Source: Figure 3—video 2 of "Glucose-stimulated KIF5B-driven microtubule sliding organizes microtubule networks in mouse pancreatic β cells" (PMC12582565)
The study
The authors use MIN6 cells (a mouse insulinoma β-cell line) and mouse islets to ask whether the motor kinesin-1 (KIF5B) moves microtubules and shapes their layout.

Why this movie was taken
It tests kinesin rebuilt from two parts. Live MIN6 cells express mEmerald-tubulin, shown in inverted grayscale (microtubules dark). Rows, labelled: control; KIFDNwt+motor; KIFDNmut+motor. KIFDNwt is a motor-less KIF5B tail; KIFDNmut has point mutations in the tail's microtubule-binding site. In the paper, rapalog joins each tail to a KIF5C motor domain. Left, a wider view of the cell; right, an enlargement. Two regions were bleached, leaving an unbleached 'fluorescent belt' between them; the cyan lines appear to mark the bleach edges. The movie starts before bleaching. Spinning disk confocal, projections of a thin ventral layer, 10 s between acquired frames for about 5 min; last frame shown is 04:40 post-bleach. Scale bar 2 µm (enlargements).

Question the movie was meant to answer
Do microtubules from the unbleached belt change position after bleaching, and does this differ between the three conditions?

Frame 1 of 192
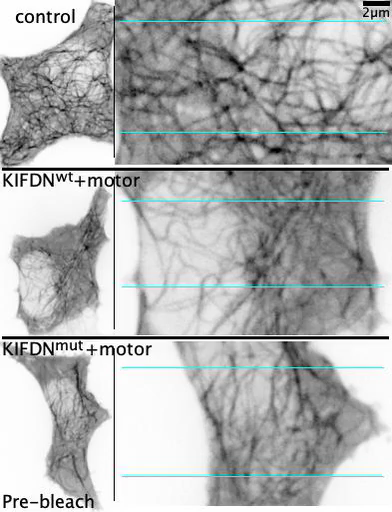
These MIN6 β cells fill their cytoplasm with microtubules, the tracks that carry insulin granules, and all three cells are still unperturbed: the label reads pre-bleach, and mEmerald-tubulin marks polymer both between and beyond the bleach edges. In β cells generally, many microtubules arise at the Golgi and form a tangled mesh rather than a simple radial array. Kinesin-1 usually hauls cargo along them, but its heavy-chain tail has a second microtubule-binding site, so a motor walking on one microtubule while its tail grips another could slide the two past each other. The rebuilt motor tests this: the wild-type tail should be able to hold a microtubule as cargo, whereas the mutant tail should not. Bleaching will leave a marked belt, so any labelled microtubule pushed beyond its edges will stand out.

The control cell holds a dense criss-crossed mesh with thick bundles and crossing points. The KIFDNwt+motor cell has sparse, looping microtubules in a pale region, probably under the nucleus, beside a dense focus amid diffuse tubulin signal. The KIFDNmut+motor cell has many microtubules running along its long axis. Bends may record past pushing forces, but one still frame of one cell per condition cannot show sliding or establish a difference.

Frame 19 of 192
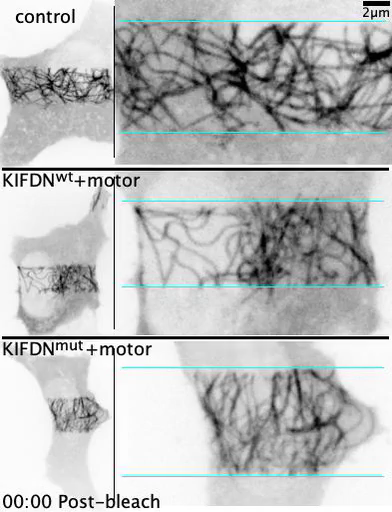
Bleaching has silenced the fluorophores on microtubules flanking the belt without necessarily removing the polymer, so each cell now carries a marked cohort of labelled microtubules. Only haze remains beyond the edges, probably soluble tubulin, which diffuses quickly, plus bleached polymer. Growth out of the belt should draw on this dimmed pool and look faint, so a strongly labelled segment crossing an edge would mean that existing polymer moved.

The control's main bundles and crossing points persist from before the bleach. In the KIFDNwt+motor cell, the thin loops in the pale region have changed course, so microtubules bent or moved during the unstated gap before this frame, although focus may contribute. The KIFDNmut+motor cell keeps most of its lengthwise microtubules.

At 00:00, a faint patch in the control and short ends in the KIFDNwt+motor cell already lie past the edges. Incomplete bleaching or early movement could explain them, so they are the baseline. The labelled microtubules in the KIFDNwt+motor cell's far process were simply left unbleached.

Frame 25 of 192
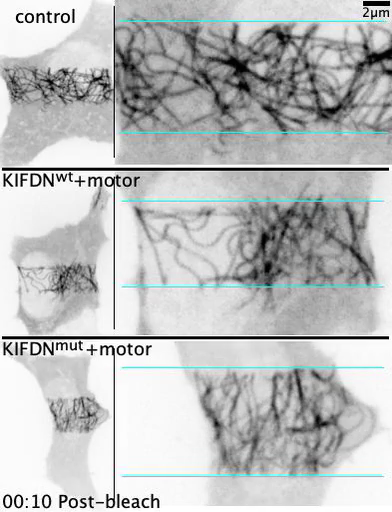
Within 10 s, labelled microtubules are already moving in two of the three cells. In the control, the faint patch beyond the lower edge has become short curved segments, one now farther out and apparently detached from the belt. A detached labelled piece fits transport of existing polymer better than growth, although its connection could lie out of focus. Endogenous kinesin-1 is a plausible driver.

In the KIFDNwt+motor cell, a straight microtubule end reaches roughly 1 µm past the upper edge, about twice its starting distance, and thin ends reach farther below. The loops in the pale region have also changed course, with one arm of a V-shaped pair gone from its place. Rebuilt kinesin pushing on microtubules could do both, but an advance this small and faint is also within reach of plus-end growth.

The KIFDNmut+motor microtubules stay within the edges, with only slight shifts of the loop in the side protrusion. One interval is too short to call this a difference.

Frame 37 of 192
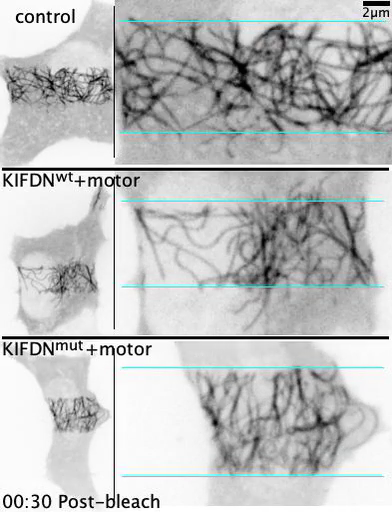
Rebuilt kinesin with the wild-type tail appears to be driving microtubules out of the belt. In the KIFDNwt+motor cell, a fan of ends below the dense focus now reaches about 3 µm past the edge, up from just under 2 µm. Its speed, roughly 4–5 µm/min, is within reach of plus-end growth, but its strong label favours transport of existing polymer over assembly from the dimmed pool. Above the belt, ends that projected straight at 00:10–00:20 are curved or kinked by 00:30, as if pushed against resistance.

The control cell also moves polymer, but less: a second curved microtubule emerges at 00:20, and the first hook advances only slightly. That hook now seems to run back to the belt, which weakens my earlier case for a detached piece.

The KIFDNmut+motor microtubules bend and shift inside the belt without clearly leaving it, so they are not immobile. This matches a tail that cannot hold microtubules as cargo, although it is one cell at 30 s.

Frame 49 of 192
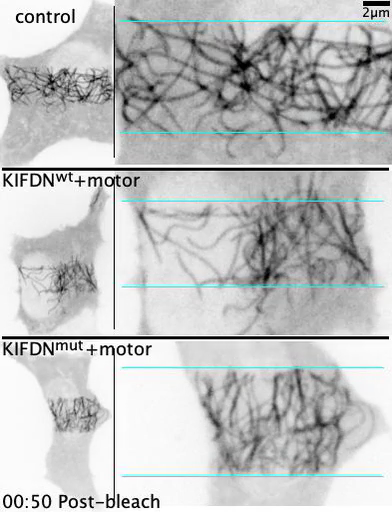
In the control cell, microtubules are now visibly sliding and bending too, probably through endogenous kinesin-1. The second hook reaches only slightly farther past the lower edge, just under 2 µm, but it darkens along its length and becomes clearly continuous with a strongly labelled microtubule in the belt. That fits labelled polymer being fed outward, although better focus could contribute. New curves appear just inside the edge, while the thick central crossing keeps its place, so the mesh rearranges around it.

In the KIFDNwt+motor cell, several ends now stand about 2 µm above the belt. Below it, the longest microtubule keeps going: in the wider view its front lies about 4.3 µm past the edge at 00:40 and nearly 5 µm at 00:50, still close to 4 µm/min and still strongly labelled. A neighbouring microtubule meanwhile bends into a wave rather than advancing straight, so some pushed polymer runs on while some buckles. The curved ends I read as resisted at 00:30 give way to straight ones by 00:50, so that bending was transient or those were different microtubules.

KIFDNmut+motor microtubules still shift without clear export, now contrasting with both other cells.

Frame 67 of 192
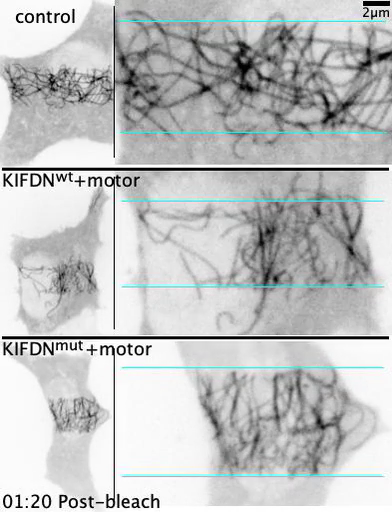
Kinesin-driven sliding is probably now pushing out bent lengths of microtubule, not just tips. In the control cell, two arches bulge past the upper edge between 01:10 and 01:20, one a narrow hairpin whose arms both lead back to the belt. End growth alone does not easily make such a loop, but pushing on a microtubule held elsewhere does. At 01:00 a short labelled piece also appears about 1 µm below the belt, then extends outward as a thin line. Export is not one-way: the second hook loses much of its reach by 01:20, through depolymerization, recoil or a shift out of focus.

In the KIFDNwt+motor cell, the two microtubules below the belt part company. One remains a long, strongly labelled strand: its front is nearly 6 µm past the edge by 01:20, where it stops and folds back into a hairpin near the far side of the cell, so continued pushing probably goes into bending. The other comes free: by 01:10 it is an S-shaped piece 2–3 µm out with both ends visible, and by 01:20 it has curled into a hook. A whole labelled microtubule outside the belt is hard to explain by growth. Ends above the belt also turn from straight to bent.

KIFDNmut+motor microtubules only jostle within the edges, so the lack of clear export persists through 01:20.

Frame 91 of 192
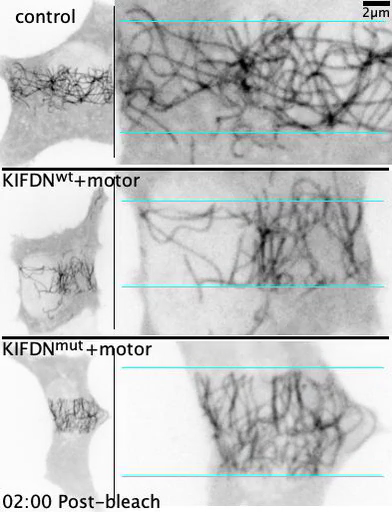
Kinesin-driven sliding probably still explains what leaves the belt, and both moving cells now show whole pieces outside it. In the control, the piece that appeared below the belt at 01:00 sharpens by 01:40–02:00 into a nearly straight segment that runs from within 0.5 µm of the edge to beyond 2 µm, with no labelled link back. Transport of a whole labelled piece fits that better than growth, although severing or a stretch out of focus could also create the gap. More wavy lengths gather beside the persistent hook, while the narrow hairpin above loosens after 01:40.

In the KIFDNwt+motor cell, the free hook below the belt moves bodily outward, by about 1.3 µm between 01:40 and 01:50, and by 02:00 it meets the outer part of the long strand. This is direct evidence that existing polymer is carried, because both ends travel together. The strand's own front stays stalled about 6 µm out while a small loop forms nearer the belt, as expected if its rear is still pushed. Above the belt, straight ends give way by 01:40 to an arch that persists, and a curved piece lies beyond it at 01:50 with no visible link.

KIFDNmut+motor microtubules largely keep their lengthwise layout and still show no clear export after two minutes.

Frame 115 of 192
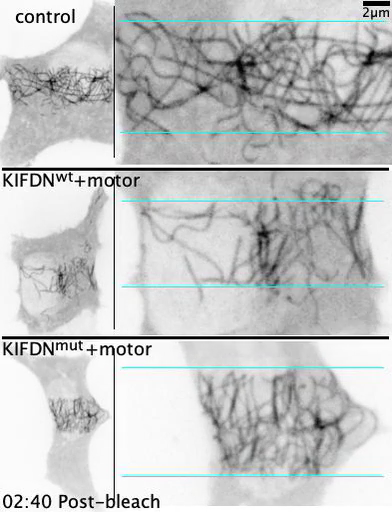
Sliding continues in the two cells with kinesin able to carry microtubules, and much of the force now seems to go into curling the polymer. In the KIFDNwt+motor cell, the arch above the belt becomes two adjacent labelled loops by 02:40. Pushing on microtubules whose leading parts are obstructed or held would do this. A small labelled curl also lies nearly 4 µm beyond the upper edge, apparently separate from the belt, although the unbleached process is another possible source. Below, the long strand loses its link to the belt between 02:00 and 02:10, through severing, local depolymerization or part of it leaving the thin ventral layer. Its outer part does not vanish: the wider view shows it as a folded, thinning piece roughly 3–6 µm out through 02:40, so the labelled polymer exported earlier now lies clear of the belt. The knot left about 2 µm out is gone by 02:40. New thin curves then emerge from the belt there.

In the control cell, the isolated segment shifts farther outward and has nearly left the enlarged view by 02:40, which strengthens the case for transport of a whole piece. The hook persists outside.

KIFDNmut+motor microtubules still only jostle; a few ends touch the lower edge without advancing.

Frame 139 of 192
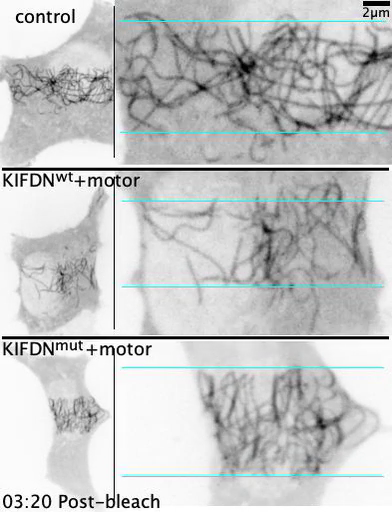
Kinesin-driven sliding probably continues, and it is now coiling microtubules as well as exporting them. In the control cell, the persistent hook closes into a small loop by 03:00. Its link to the belt fades at 03:10 but an arm runs back to the edge again at 03:20, so this microtubule probably stays attached and the gap was a brief change of focus. The isolated piece below the belt is bent into a J from 02:50, with its bend still about 2 µm out; it persists without clear further advance, so transport can stall and turn into bending. Within the belt, the thick central crossing stays in place as a star-like node while microtubules around it rearrange.

In the KIFDNwt+motor cell, the two loops above the belt give way to one narrow hairpin within 10 s, and it persists, as expected if pushed polymer is held at both arms. Below, a thin microtubule lengthens from about 2.6 to 3.4 µm past the edge; being faint and slow, it could be growth as well as transport. The pale-region loops barely move, so force is uneven within this cell.

KIFDNmut+motor microtubules bend and brush the edges but still show no clear export.

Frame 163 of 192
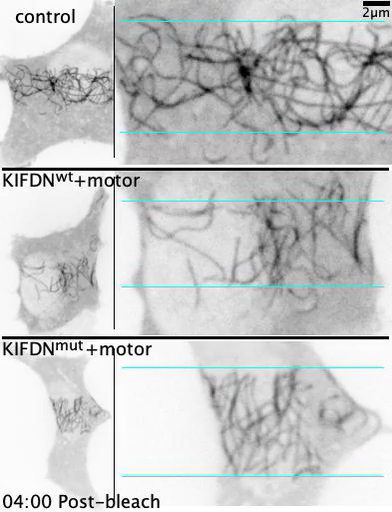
Kinesin-driven sliding probably continues in the first two cells. In the control, the detached curve about 2 µm below the belt persists and lengthens slightly, while a straight labelled end beside the hook, already across the edge, advances to about 1.7 µm by 03:40 and then gains little. Inside, the star-like node stays in place and a thick arc forms nearby, so microtubules are being gathered into bundles as well as exported.

In the KIFDNwt+motor cell, the thin microtubule reaching about 3 µm out persists to 03:50, but by 04:00 a rounded loop stands closer to the edge. It may have buckled back, or shortened while a neighbour was pushed out. The dense focus has meanwhile loosened into separate strands, visible by 03:50.

The KIFDNmut+motor cell abruptly loses its dark crossing and many microtubules near the side protrusion between 03:50 and 04:00, leaving a small curl. No labelled polymer appears beyond the edges, so export does not explain this; depolymerization is possible, but a cell movement or focus shift is likelier.

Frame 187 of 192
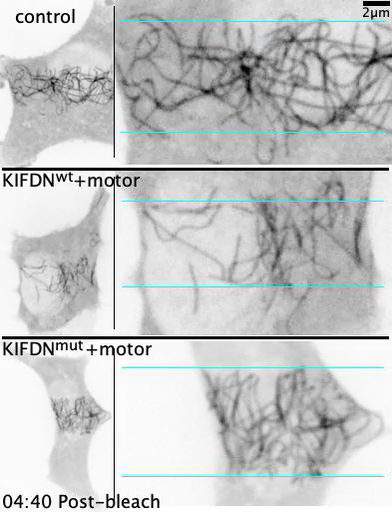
Microtubules are still being driven past the edges in the first two cells. In the KIFDNwt+motor cell, the rounded loop below the belt gives way by 04:10–04:20 to a kinked strand reaching just over 3 µm out, which persists to 04:40. Its reach nearly doubles within 20 s, as expected if a pushed, buckled microtubule straightens and its front runs on, although a replacement by a neighbour or some growth is possible. In the pale region, a straight microtubule keeps its length of about 3.9 µm while both ends shift the same way, its outer end now just over 2 µm past the edge. Growth at one end would lengthen it, so this one is being moved whole, though slowly.

In the control, the hook becomes a long hairpin about 2 µm deep. The thick arc loosens while the star-like node persists.

The KIFDNmut+motor cell regains its dark crossing and neighbouring microtubules in place by 04:10, so the loss at 04:00 was a focus change, not depolymerization. A few short ends now protrude by less than 1 µm below the belt, but there is still no clear export at 04:40. That fits a need for tail–microtubule binding, within the limits of one cell per condition. Why endogenous kinesin-1 does not compensate is not shown; the added motors may compete with it for tracks.

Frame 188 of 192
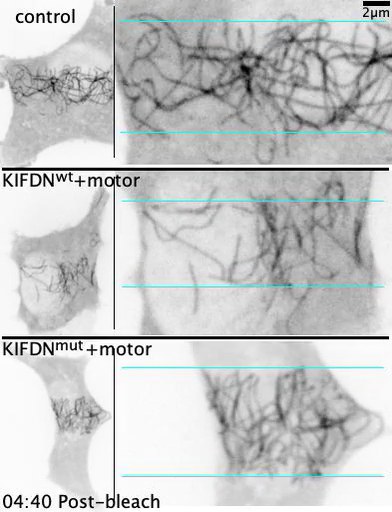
No biological change can be read here: the clock still reads 04:40 and the microtubules match the previous frame in all three cells, so this is the same acquired time point shown again. The stillness does not mean that sliding has stopped.

The held view shows where labelled polymer has ended up. In the control cell, the hairpin and a separate short piece both lie about 2 µm below the belt. In the KIFDNwt+motor cell, a looped bundle projects above the belt and the kinked strand extends below it, while a straight microtubule in the pale region also crosses the lower edge by about 2 µm. The KIFDNmut+motor network remains essentially confined, with only faint ends at or just past the lower edge. This is consistent with kinesin needing its tail grip to move microtubules, though it shows only one cell per condition.

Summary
MIN6 β cells appear to use kinesin-1 to slide microtubules: the motor walks on one while the tail grips another, so polymer itself becomes cargo. Bleaching left a labelled cohort whose movement could be followed against a dim background. In the control, probably through endogenous kinesin-1, curved pieces lay past the edge by 00:10–00:30, arches bulged out by 01:20, and a piece seen outside from 01:00 had no visible link to the belt by 01:40. A long hairpin remained at 04:40. In the KIFDNwt+motor cell, ends reached about 3 µm out by 00:30 and one strand nearly 6 µm by 01:20, advancing at about 4 µm/min before it stalled and folded. A freed hook moved bodily outward at 01:40–01:50, and the strand separated from the belt at 02:10 but persisted outside. Arches, loops and a kinked strand followed. Export was intermittent, with stalling, retreat and buckling. KIFDNmut+motor microtubules bent and shifted inside the belt, with ends protruding less than 1 µm. Their apparent loss at 04:00 reversed by 04:10, so it was a focus change.

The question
Partly answered. Belt microtubules change position in all three cells, but clear displacement past the edges occurs only in control and KIFDNwt+motor. Frame 37 (00:30) shows the early difference, frames 67 and 91 (01:20, 02:00) show free labelled pieces outside the belt, and frame 188 (04:40) shows the mutant cell still confined. Movement of whole pieces argues against growth; some faint ends remain ambiguous. This supports a need for tail–microtubule binding. The study's companion movie of tails without the motor, which shows the same control cell, sharpens the reading: the KIFDNwt tail alone leaves the belt confined, so adding the motor plausibly restores sliding, whereas the KIFDNmut tail alone still lets strands and a loop leave the belt. The mutant tail by itself therefore does not suppress endogenous sliding, and the confinement seen here needs another cause, such as added motors competing for tracks, or cell-to-cell variation. In another companion movie, much less leaves the belt after KIF5B knockdown than in its control, which supports endogenous kinesin-1 as the driver. The movie shows one cell per condition, without quantification or a no-rapalog control, and cannot rank KIFDNwt+motor against control.

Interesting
1. Exported microtubules often form hairpins and loops (control 01:20, 04:40; KIFDNwt+motor 01:20, 02:40–04:40). Pushing on polymer held or blocked elsewhere could cause this and help make the β-cell mesh tangled. Moderately sure. Test: track photoconverted segments alongside a plus-end marker, with acute kinesin inhibition.

2. The control's central node holds its position within about 0.5 µm from 00:00 to 04:40 while neighbouring microtubules rearrange. It could be an anchoring site, perhaps at the Golgi, where most β-cell microtubules nucleate (PMC9305484), or ends gathered by motors. Low confidence. Test: co-image Golgi, CAMSAP2 and EB3, then disperse the Golgi or inhibit dynein.

3. In the KIFDNwt+motor cell's pale region, the loops barely move after 02:00, yet a nearby straight microtubule moves whole: from 01:00 to 04:40 its length stays near 3.9 µm while its outer end goes from about 1 to 2.2 µm past the edge and its inner end follows. At about 0.3 µm/min it is over ten times slower than the long strand. Fairly sure of the movement, unsure of its driver; microtubules may differ in modification, anchoring or motor access. Test: image motor and tail on the same microtubules, then stain for acetylated and detyrosinated tubulin.

